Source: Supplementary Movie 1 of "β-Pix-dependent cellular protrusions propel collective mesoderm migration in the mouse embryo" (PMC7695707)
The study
The authors image living mouse embryos at about E7.5 and track single cells to ask how nascent mesoderm cells move after leaving the primitive streak, and whether the Rac1/Cdc42 activator β-Pix (Arhgef7) plays a part. They compare wild-type embryos with embryos lacking β-Pix in the epiblast and its derivatives.

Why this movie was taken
It is the wild-type reference for cell tracking in the mesodermal wing. One live embryo is seen from its lateral side (sagittal optical sections). Green is membrane-GFP, outlining epiblast-derived cells including mesoderm; Hex-GFP, also green, labels visceral endoderm cells on the anterior side. Coloured lines are cell trajectories, colour-coded in time; the grey spheres probably mark current positions of tracked cells. Each image projects confocal sections 8 µm thick in total, taken every 5 min for 1 h 30 min. No clock or scale bar is visible in the frames supplied. In the paper's related figure anterior is left and proximal is up; this is not stated for the movie. The file has more frames than time points.

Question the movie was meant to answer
How do individual wild-type mesoderm cells move over time, in which directions, and how do their paths compare with those of their neighbours?

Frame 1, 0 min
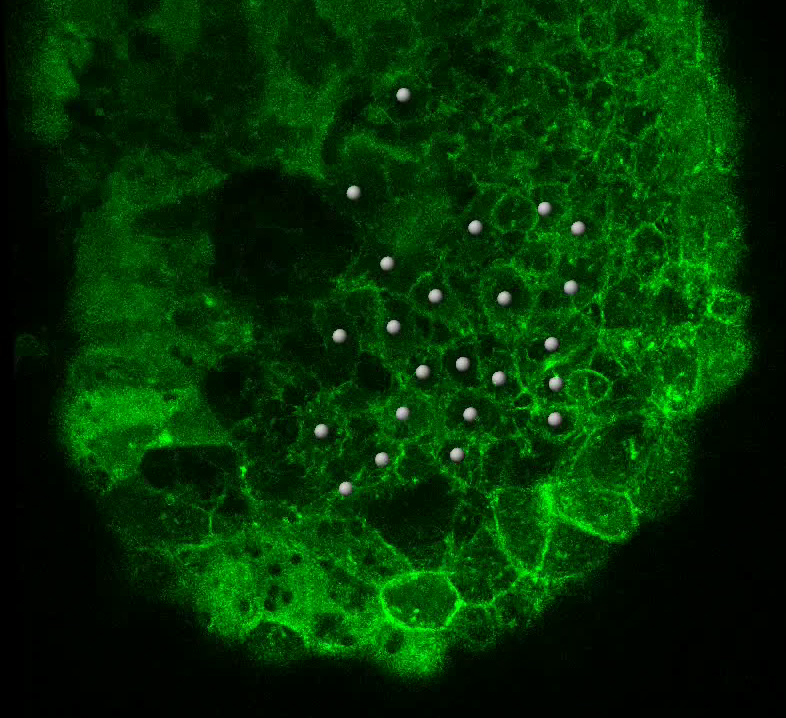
The embryo is gastrulating: epiblast cells undergo an epithelial-to-mesenchymal transition at the posterior primitive streak, then migrate as mesodermal wings around each side, between epiblast and visceral endoderm. In other mouse embryos such cells follow meandering but directional paths that depend on Rac1 and RhoA, and send thin protrusions toward both neighbouring layers (PMC6450669). This wild-type embryo sets the baseline for asking whether β-Pix helps keep those paths oriented and coordinated.

The wing already looks populated and mesenchymal. Membrane-GFP outlines irregular cells with ragged, finely branched edges and dark spaces between them, unlike a tight epithelium; some of the fine processes are probably protrusions. Hex-GFP instead fills broad, smooth visceral endoderm cells, some dotted with dark, vacuole-like holes, along one flank and toward the distal tip. That flank is therefore probably anterior, with the streak on the opposite side. The large dark profiles nearby are probably unlabelled visceral endoderm cells. A few big polygonal cells with strong membrane-GFP near the distal margin are epiblast-derived, perhaps definitive endoderm that has joined the outer layer.

About two dozen spheres, probably tracked cells, are spread through the wing, from its leading region back toward the streak. No trajectories exist yet, so direction, speed and coordination remain open.

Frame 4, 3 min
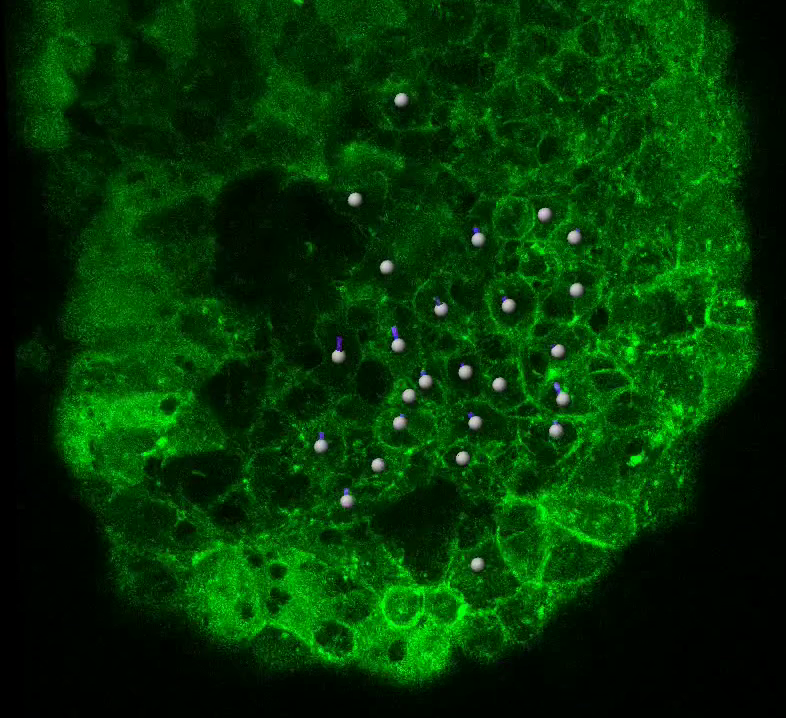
A large epiblast-derived cell near the distal tip has just divided: its single strong membrane-GFP outline is now two rounded daughters, still pressed together with membrane between them. An actomyosin ring presumably drove this cleavage. The earlier view of this cell as simply a big polygonal one needs correcting, because at 0 min it was probably already in mitosis. Its neighbours stay joined around the pair, so the surface layer keeps its continuity.

In the wing, nearly all tracked cells shift distally, but unequally. Two neighbours in the more anterior part go furthest, while several others barely move. The outer layer, including Hex-GFP cells and distal junctions, shifts distally almost as far as the typical tracked cell. Most of this common step is therefore probably whole-embryo drift or tissue growth, and crawling is clear only in the cells that far exceed it. No clear anterior bias shows yet, and one short step cannot establish persistence. Two more cells have joined the tracked set; their origin is not resolved.

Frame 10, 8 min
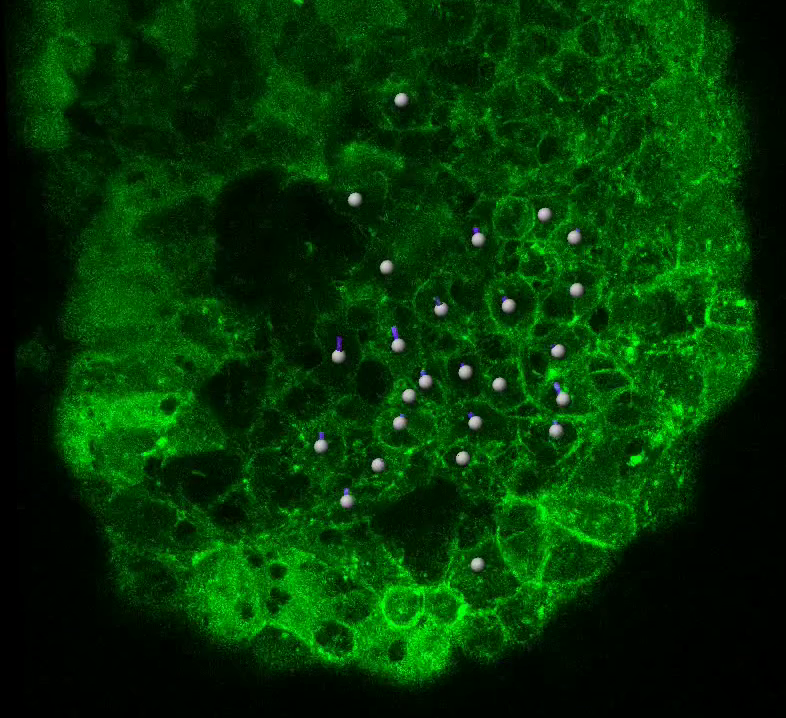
The mesoderm gives no new information here: every membrane-GFP outline, tracked cell and short path is unchanged from 3 min, down to the fine processes. Living mesenchymal cells would be expected to remodel at least some protrusions over five minutes, so this is almost certainly one confocal time point held across several movie frames, not a pause in migration. The wing's distal shift therefore still rests on a single sampled step of about 5 min, and persistence and any anterior turn remain untested.

The same sampling limits what can be said about the division near the distal tip. The mother cell was still single at one time point and its daughters were separated by membrane at the next, so furrowing fell between samples. That is plausible, since in other mammalian cells anaphase and furrow ingression together take only several minutes. The daughters' unchanged rounded shape does not show that they are slow to spread back into the surface layer.

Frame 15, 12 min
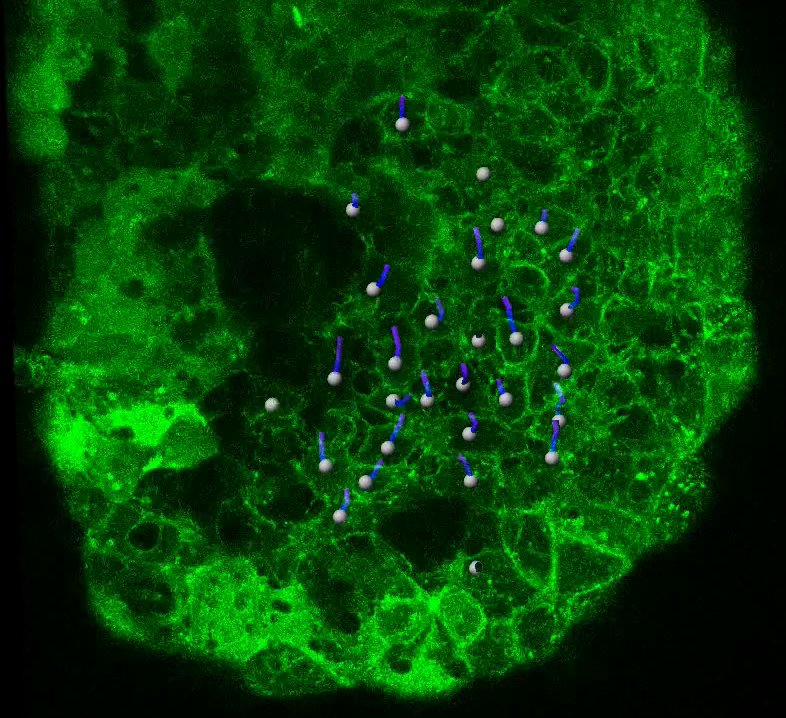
Mesoderm cells keep advancing distally across two new sampled positions, but the tissue around them travels the same way. The outer layer and the adjacent large unlabelled profiles, probably visceral endoderm, move distally about two-thirds as far as the typical tracked cell. Much of the shared advance is therefore probably whole-embryo drift or growth, and only the remainder is crawling relative to surrounding tissue. In the second step the cells also edge slightly anteriorly while the distal surface layer moves posteriorly, a first hint of active anterior movement.

Neighbours share a direction without moving in lockstep. Several cells veer anteriorly while others tilt posteriorly, so spacing and probably contacts change, as expected of a loose mesenchyme rather than a rigid sheet. The wing's ragged membrane-GFP processes also change, consistent with protrusion turnover.

Near the distal tip, the two daughters have lost their round outlines and become angular, meeting at a strong membrane focus. They are probably relaxing mitotic cortical tension and rebuilding junctions within the surface layer. Anterior Hex-GFP brightens too fast to establish new expression; a focal shift is likelier.

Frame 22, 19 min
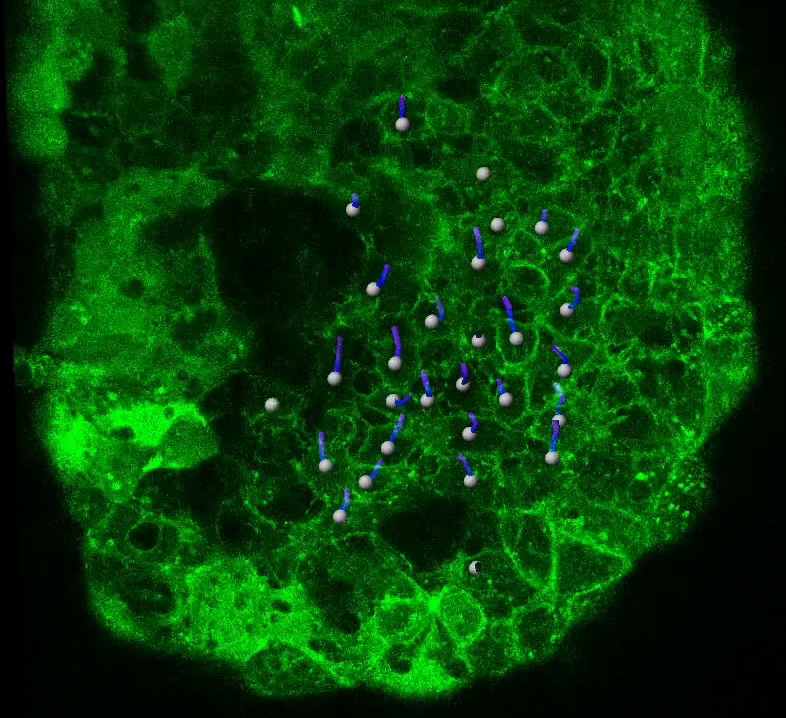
The embryo shows no new behaviour here: membrane-GFP outlines, fine wing processes, tracked cells and their paths all match 12 min exactly, as do the angular daughter cells near the distal tip. Mesenchymal cells that were advancing and remodelling a moment ago would hardly freeze together down to their finest processes, so this is another held time point rather than a migratory pause.

This hold outlasts the nominal 5 min sampling interval, so the labelled minutes follow the embryo's clock only loosely. Crawling speeds, and the pace at which the daughters lost their round shape, should therefore be judged per sampled step. The evidence for persistence is still only a few steps of mainly distal advance, with neighbours diverging modestly. A few tracked cells have almost no visible path; they may be newly tracked, nearly stationary or moving mostly in depth, so they cannot yet be called non-migratory.

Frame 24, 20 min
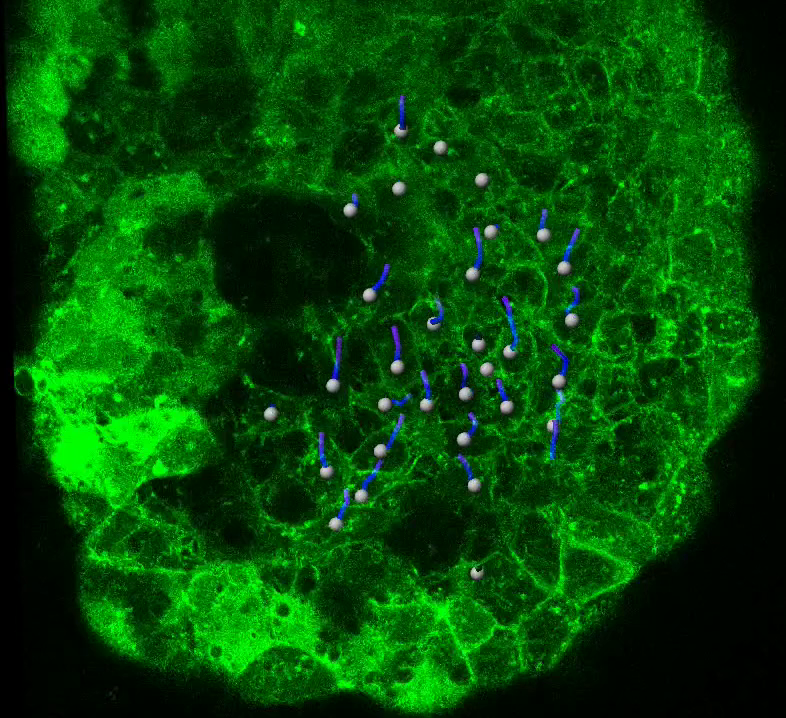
The mesoderm takes another sampled step, and nearly all tracked cells keep moving distally, so persistence now holds over several steps. Distal surface-layer junctions and a large unlabelled profile shift the same way by an amount similar to many of these moves, so drift or growth matters more here than at 12 min. Crawling relative to the tissue is clearest in a few faster cells, several toward the posterior side and one near the wing's distal front. Some tilt anteriorly while neighbours go straight or slightly posteriorly, which fits individual protrusive steering within a shared heading. One posterior cell loses its marker, probably by leaving the imaged depth; three others join the tracked set.

Anteriorly, straight membrane-GFP borders now outline an angular, probably epiblast-derived cell between Hex-GFP domains. It could be definitive endoderm among visceral endoderm, but the neighbouring vacuoles sharpen too, so a focal shift may have revealed it. Near the tip, the daughters' borders have straightened further, consistent with junctions tightening after division.

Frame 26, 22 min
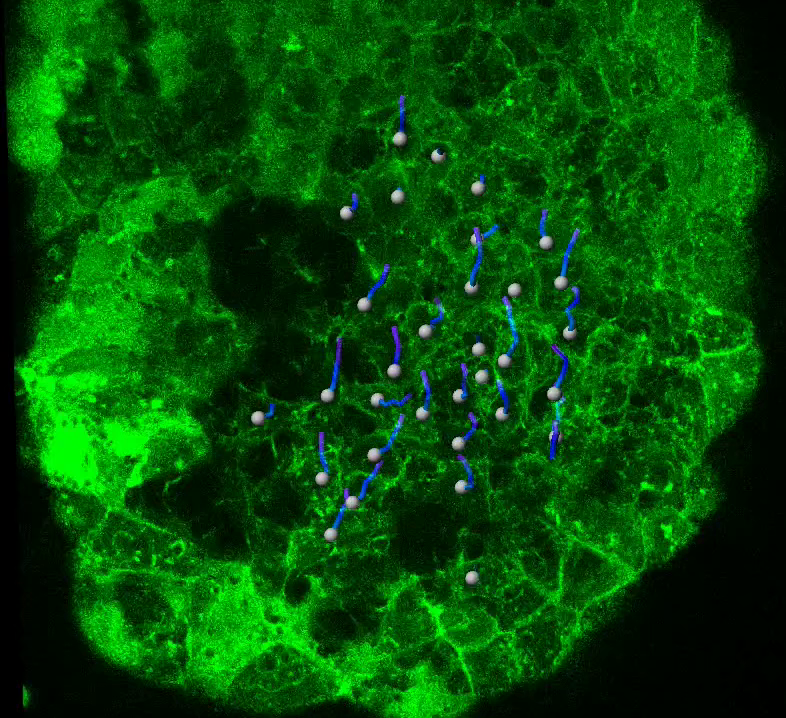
The mesoderm cells take another sampled step, and their headings now tilt anteriorly as well as distally, the first clear anterior bias in these tracks. Most tracked cells move a little toward the Hex-GFP flank, but anterior surface borders and a vacuole make a similar move, so much of that common component is probably tissue or whole-embryo motion. Active steering is better supported in three cells that exceed it: the most anterior tracked cell, one in the proximal wing and one near the distal front. Several posterior cells instead run almost straight distally, and one mid-wing cell edges back proximally, so guidance still leaves room for individual choice.

Ahead of the wing, fine membrane-GFP strands appear in the dark zone, perhaps protrusions exploring the route or processes brought into focus. The angular anterior cell now contains rings and puncta, probably vesicles; neighbouring texture changes too, so a focal shift remains likely, and its definitive endoderm identity stays unproven.

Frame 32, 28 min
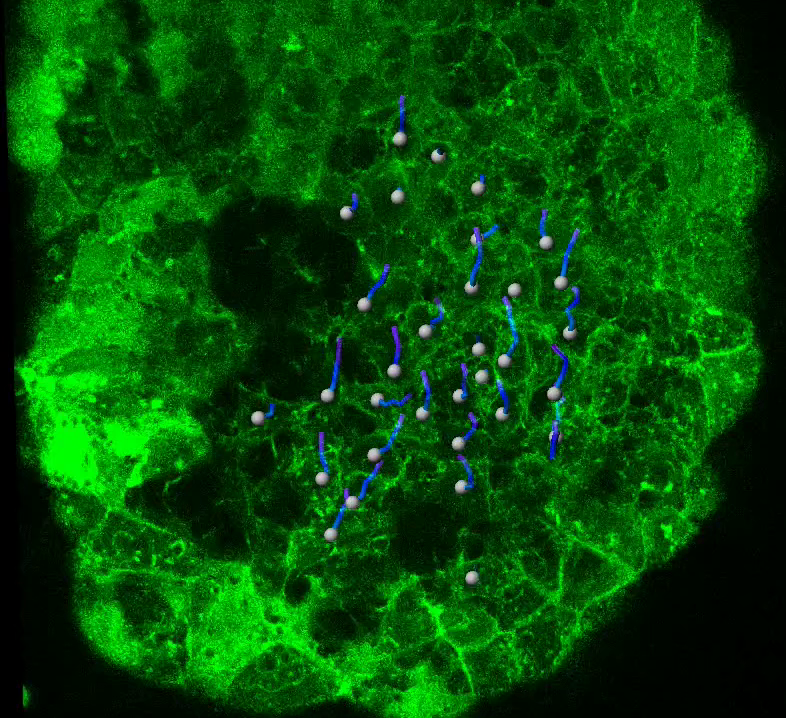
The embryo shows no new behaviour: the wing's fine membrane-GFP processes, the strands ahead of it, the vesicle-like rings in the angular anterior cell and every tracked cell match 22 min. This is almost certainly one time point held again, so the anterior tilt still rests on a single sampled step, and the strands cannot yet be judged as extending or retracting protrusions.

The accumulated paths do show how differently close neighbours have travelled. Most run distally with modest bends, whereas one mid-wing cell has gone almost entirely anteriorly between cells heading distally. Near the distal front, a trailing cell now lies close to where the cell ahead of it began, and their paths run nearly parallel. It may be following through contact or along shared matrix, but a common guidance cue or tissue drift would give the same pattern, and the projection cannot show whether the two cells touch.

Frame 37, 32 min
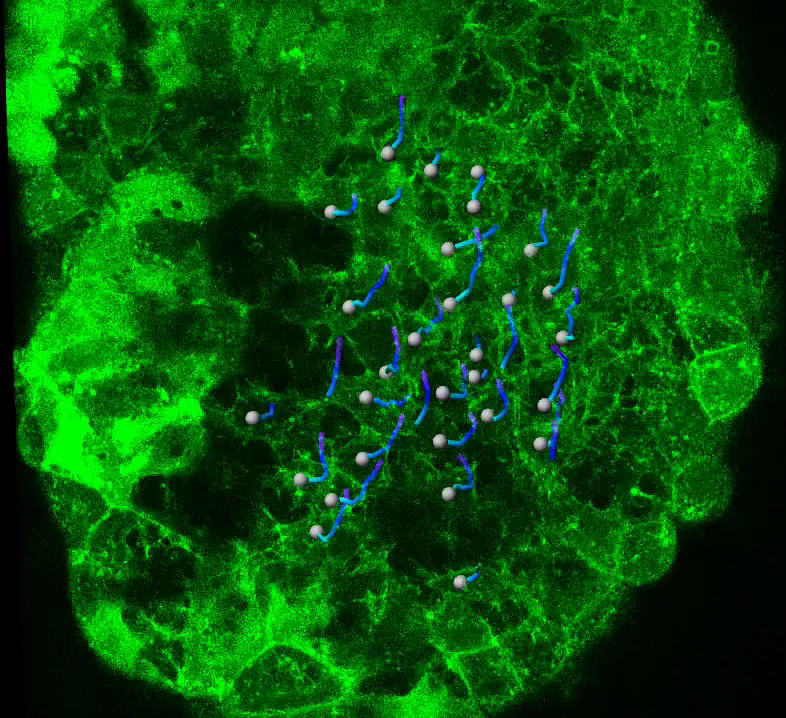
The mesoderm cells now gain ground anteriorly, so many paths look hooked: distal first, then toward the Hex-GFP flank. Two changes make the hook, and both hold over two new sampled steps. The distal shift that had been carrying the whole embryo stops, while most tracked cells still creep distally; and nearly all of them step anteriorly. The anterior surface borders stay nearly still, so the cells do approach the Hex-GFP flank. Posterior and distal surface tissue also moves anteriorly, however, by more than half as much. Active steering toward a shared cue or open matrix probably contributes, but a slight embryo rotation or regional tissue movement could supply much of the anterior step.

Neighbours turn together but unequally: two proximal-wing cells and several near the distal front go furthest, while others barely move. Near that front, the trailing cell crosses its leader's old path and the leader hooks slightly proximally, which weakens my suggestion of following. Three tracked cells lose their markers, probably by leaving the imaged depth.

Along the posterior-distal margin, surface cells now bulge as rounded domes. They may be relaxing lateral tension or rounding, but nearby junctions also fade, so a focal shift may contribute.

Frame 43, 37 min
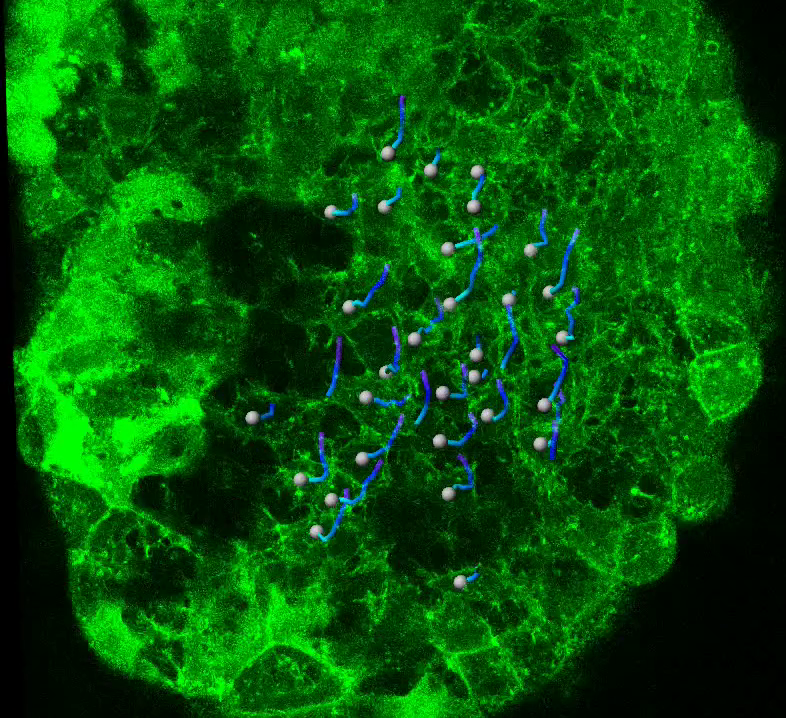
The embryo shows no new behaviour: every tracked mesoderm cell, the wing's fine membrane-GFP processes, the anterior Hex-GFP domains and the domed surface cells match 32 min. This is almost certainly another held time point, so the anterior turn is neither strengthened nor weakened, and whether the domes are rounding up or were revealed by a focal shift stays open.

The accumulated paths do clarify who shares the turn. Hooks occur in cells from the proximal wing to the distal front, on short paths as well as long ones. Something wing-wide rather than one local obstacle must lie behind them. It may be a shared guidance cue, but the bend also falls where the whole embryo's distal shift ended, and that alone would put a corner in every path. The three paths that lost their markers end while still running mainly distally. Those cells probably dropped out of tracking before or during the turn, so their straight paths are not evidence that they ignored it.

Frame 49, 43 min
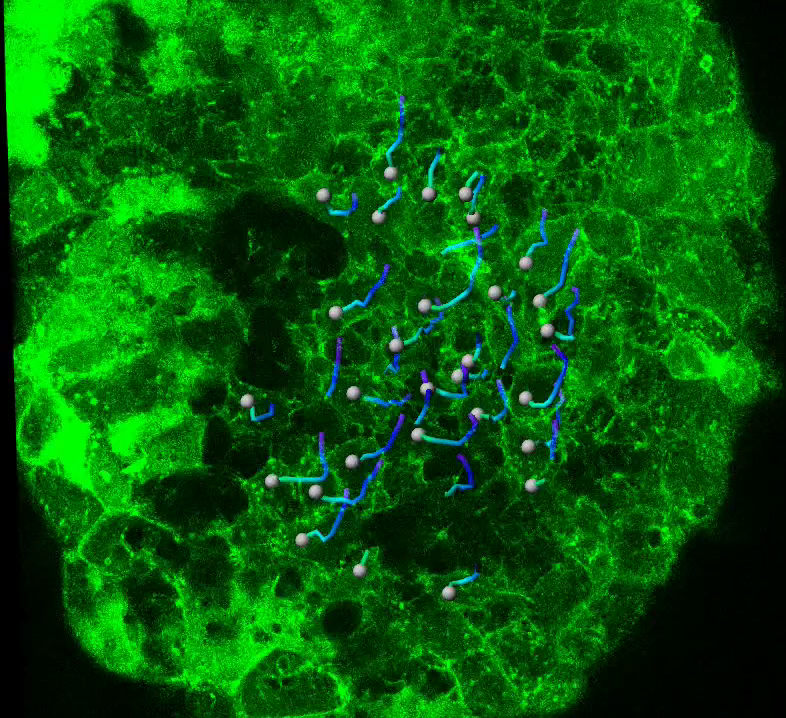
The mesoderm cells keep advancing, but the wing no longer shares one heading. Mid-wing and distal-front cells extend their anterior run; one near the front moves almost straight toward the Hex-GFP flank while the nearby surface junction is still, so that step is probably active crawling. The next step is less telling, because that junction shifts anteriorly about as far. Most proximal cells instead move distally, roughly twice as far as the tissue around them and while the anterior outer layer stays almost still; drift or growth may supply part of this, but crawling probably adds to it. The two most anterior tracked cells turn proximally, which neighbouring endoderm does not do, and this suggests individual steering, perhaps around an obstacle or toward a local cue.

Between the wing front and the Hex-GFP cells, the dark zone now breaks into rounded profiles separated by fine membrane-GFP. Mesoderm may be spreading over unlabelled endoderm, but three tracked cells drop out and surface detail changes across the embryo, so changed depth is at least as likely. The posterior-distal domes have vanished too, replaced by a smoother and slightly wider margin, which weakens my suggestion of rounding or lost tension.

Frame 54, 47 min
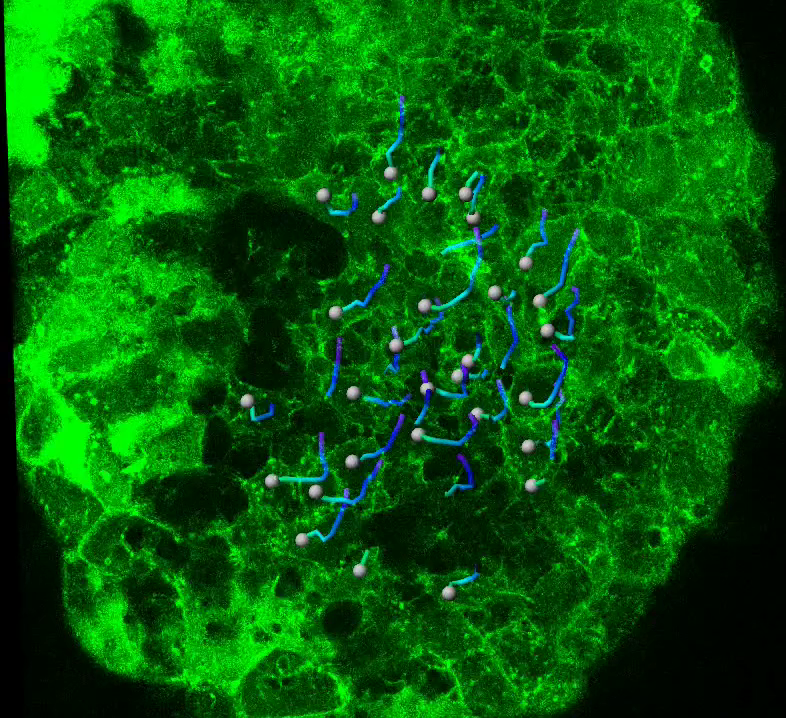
The embryo shows no new behaviour: every tracked mesoderm cell, the wing's fine membrane-GFP processes, the dark vacuoles and the Hex-GFP domains match 43 min. This is almost certainly another held time point, so the divergence in headings is neither confirmed nor reversed, and the rounded profiles ahead of the wing cannot yet be followed as cells.

The accumulated paths do bear on the two most anterior tracked cells. Although far apart, they have drawn similar small U shapes: distal, then anterior, then proximal. Two cells steering around separate obstacles would be unlikely to match so well, so a shared influence is likelier. It is not simply the embryo rotating, because both cells moved more than a third of a cell diameter proximally while the Hex-GFP layer beside them hardly moved. They may have been carried by deeper mesoderm or have answered a common cue. The long anterior runs in the mid-wing and near the distal front differ in length between neighbours, which still favours a contribution from active crawling.

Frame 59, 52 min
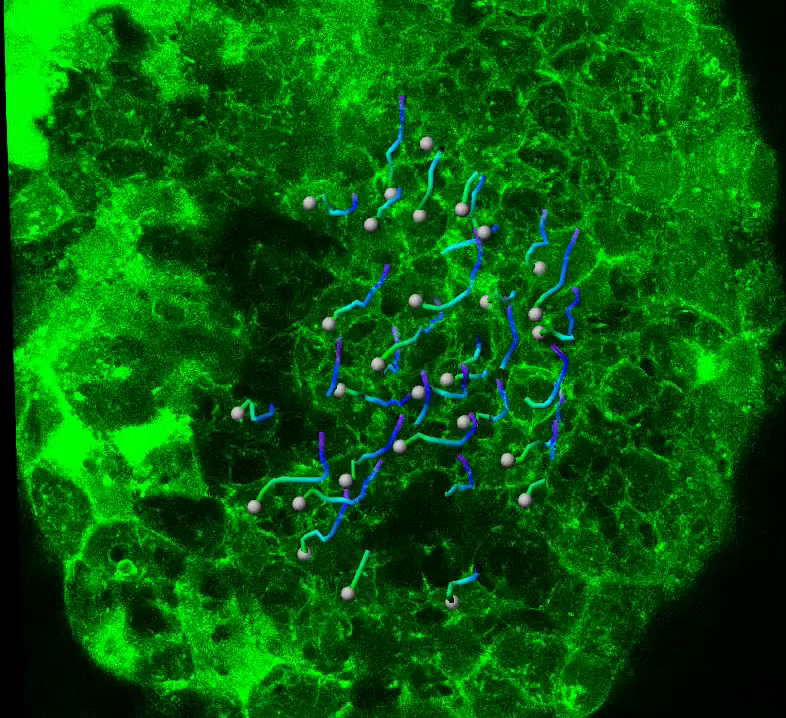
The mesoderm cells resume moving, and over two sampled steps most combine distal and anterior travel, partly restoring a shared heading. The two components have different sources. The outer layer shifts distally too, mostly in the first step, and could supply more than half of the distal advance. It makes no overall anterior movement, although single junctions near the anterior-distal margin and a bright posterior cell shift that way. The anterior travel is therefore probably mainly crawling. It is strongest in one cell at the wing's distal front, one in the mid-wing and one on the posterior side, each taking long diagonal steps. Two proximal-posterior cells move posteriorly in both steps, so wild-type mesoderm tolerates individual departures.

The two most anterior tracked cells abandon their proximal leg together and head anterior-distally. The renewed distal shift of the whole embryo explains part of this second matched change, but not its anterior part, so a shared cue or shared movement of the mesoderm remains possible.

Many wing cells now show rounder, more complete membrane-GFP outlines with fewer fine strands. They might be withdrawing protrusions, but surface and vacuole patterns change too, so a depth shift is likelier. It may also explain why two tracked cells drop out while one appears proximally.

